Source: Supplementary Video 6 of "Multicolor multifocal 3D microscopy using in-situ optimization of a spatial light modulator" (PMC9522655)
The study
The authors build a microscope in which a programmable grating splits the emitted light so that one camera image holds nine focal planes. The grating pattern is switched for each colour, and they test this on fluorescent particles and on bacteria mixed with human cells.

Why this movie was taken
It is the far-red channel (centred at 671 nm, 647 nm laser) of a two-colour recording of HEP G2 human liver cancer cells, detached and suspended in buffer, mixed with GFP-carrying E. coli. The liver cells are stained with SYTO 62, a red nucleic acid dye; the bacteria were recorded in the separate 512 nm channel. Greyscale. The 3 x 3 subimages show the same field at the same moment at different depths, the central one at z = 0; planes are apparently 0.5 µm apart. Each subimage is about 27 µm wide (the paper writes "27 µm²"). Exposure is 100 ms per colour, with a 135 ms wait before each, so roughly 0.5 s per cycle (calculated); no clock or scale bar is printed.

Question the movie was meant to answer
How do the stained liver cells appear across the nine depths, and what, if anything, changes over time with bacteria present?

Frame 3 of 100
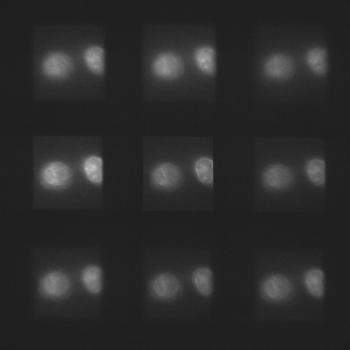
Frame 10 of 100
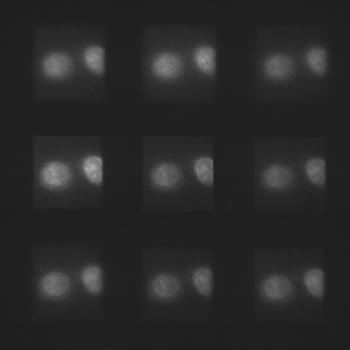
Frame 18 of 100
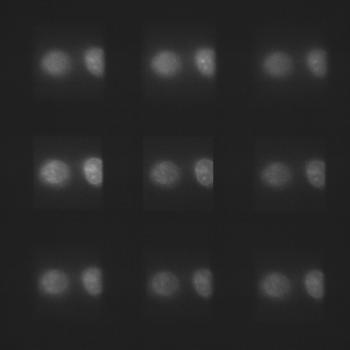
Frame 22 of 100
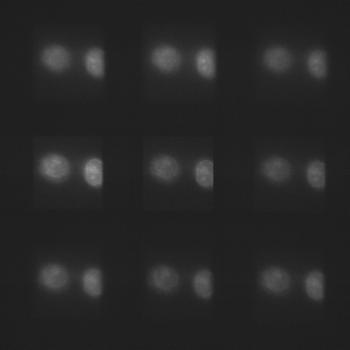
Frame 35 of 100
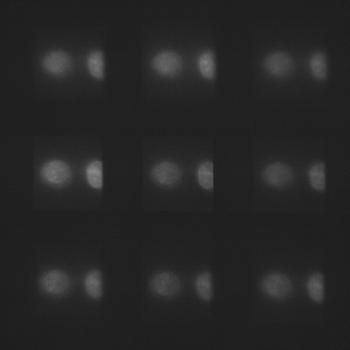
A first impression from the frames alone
The resting pair is abruptly turned, with the two nuclei moving in opposite directions. Seen: for about 7 s both nuclei hold still. The left nucleus then jumps about 1 µm, partly falls back and moves on to about 3 µm, while the right moves about 0.6–0.7 µm the opposite way. All depths agree, so stage drift alone is excluded. Known: mammalian cells do not crawl at µm/s, and thermal motion of so large a body should be several times smaller. Inference: an external torque acts on a loosely held pair. Notes on the companion recording place a bacterium swinging across the gap at this time, so a few bacteria may supply enough thrust to turn cells far larger than themselves. Local flow remains open.

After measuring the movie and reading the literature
Swimming bacteria probably shove and turn a liver cell
In this one recording, a floating human liver cell that had been still for about seven seconds is abruptly shifted almost 3 µm and turned about 30 degrees among swimming bacteria that probably push it, as the authors themselves say in one sentence, though no test here proves the cause.

The cause cannot be tested with what exists: one recording, one pair of cells, no bacteria-free or non-motile control, no tracer beads. What can be settled is the motion.

Two detached liver cells lie in buffer among swimming E. coli. For 15 frames, about 7 s by the authors' clock, their nuclei barely move, about 0.1 µm per step, as thermal motion allows. Then the left nucleus jumps 1.18 µm, falls back by half, and reaches 2.84 µm from rest by frame 22. Nine of nine depth panels agree, and no instrumental cause was found.

The reader's description needs three corrections. The right nucleus ends about 1.2 µm the other way, twice the estimate. The opposition holds for the net move and frames 18-20, but not for the first jump. And the pair does not turn as one body: the left nucleus turns 31° clockwise, the line between nuclei 16°. One bacterium stuck to the left cell turns 27° with it, so the cell itself turned.

A further burst of displacement follows at frames 44-53. Its rotation could not be measured reliably, because the panels disagree.

Bacteria are the likely source of force. A rod about 10 µm long swings through about 70° between frames 8 and 18, with its largest steps at 16 and 17, and other rods cling to the left cell. The required force, a few tenths of a piconewton, and torque, about 4 pN µm, are within reach of one to a few bacteria.

Several results go against a specific mechanism. Rod angle and cell speed are linked only at p=0.054 over ten steps. Bacterial activity in the gap does not significantly predict cell speed. Large cell steps coincide with high gap activity in 11 of 12 cases, but two control regions give 10 and 12 of 12, so the link is not specific to the gap and partly reflects rods riding on the cell. The busiest gap step had almost no cell motion. The authors' rendering places the long rod apart from the left nucleus, with a separate short rod between the cells. Contact is unresolved, and flow remains possible, though it poorly explains why one cell jumps while its neighbour hardly moves.

The novelty is low. The authors write that their overlay movie shows E. coli 'pushing and pulling on the human liver cells', and Fig 6 shows stills of it. Bacteria moving vesicles and beads of larger size with similar force is published. What remains new is a measurement of one cell's shift and turn.

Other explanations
1. Flow in the open drop, bacteria carried passively. About 17%. For: no tracers, and the non-specific activity link in a check is what flow would also give. Against: 15 quiet frames, then a jump of 1.18 µm that half falls back while a neighbour 14 µm away moves 0.2 µm. Flow generated by the bacteria counts with the main explanation.

2. Release of an elastic or adhesive hold (between the cells or on glass). About 7% alone; it may gate the bursts. The fall-back at frame 17 suggests a springy hold (inference).

3. Thermal motion. Excluded for the burst: about 7 times the expected step. It does account for the quiet jitter.

4. Stage, camera or grating shift, or spliced frames. Excluded: two nuclei move differently in 9 of 9 panels, the window edge is steady, and texture and an adherent rod turn alike.

5. Nucleus turning inside a still cell. Unlikely: one adherent rod turns 27° and moves up about 2.2 µm from frame 15 to 22. Based on one rod, which could itself pivot.

6. Liver-cell crawling. Excluded by speed (established knowledge).

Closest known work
Nearest: PMC9522655 (opened), the source paper, same recording, same claim of pushing and pulling, without measurement.

PMC9407364 (opened, passages): E. coli enclosed in lipid vesicles propel the whole vesicle at about 1 µm/s, about 0.16 pN per bacterium. Same scale of force and speed; differs in an artificial vesicle with bacteria inside.

PMC5604384 (opened, passages): a few bacteria attached to beads, 0.3 pN and 0.7 pN µm each, giving translation and rotation. Differs in an engineered bead.

PMC7141839 (opened, passages): E. coli carrying red-cell nanoliposomes; cites Alapan 2018 on erythrocyte-based bacterial microswimmers, not opened.

PMC12483993 (search opening only): attached spirochetes move Mixotricha.

PMC11552363 (search opening only): tracks bacteria near mammalian cells.

Left as new: only the numbers for one cell (size, timing, about 30° whole-cell turn, unequal response of the neighbour). Ten searches found no open paper measuring this for a nucleated mammalian cell; that search was limited.

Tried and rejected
- Camera or window shift, repeated frames: none.
- Rigid rotation of the pair: rejected.
- Strict opposite motion: fails in the first jump and in the correlation.
- Gap activity against cell speed, lags -3 to +3: no significant link.
- Large-step test: 11 of 12 above median in the gap, but 10 of 12 and 12 of 12 in control regions, so rejected as evidence for the gap.
- Rod angle against cell speed, n=10: p=0.054; one step later p=0.41.
- Single long bacterium as a lever on the left cell: weakened by the authors' rendering, which separates the long rod from the short bridging rod. The first version of this report gave it more weight.
- Rod angle after frame 19, and rod fits at frames 14 and 25-26: the fit switched objects, ignored.
- Rotation in the second burst: panels disagree.
- Right nucleus x and rotation: cut by the window.

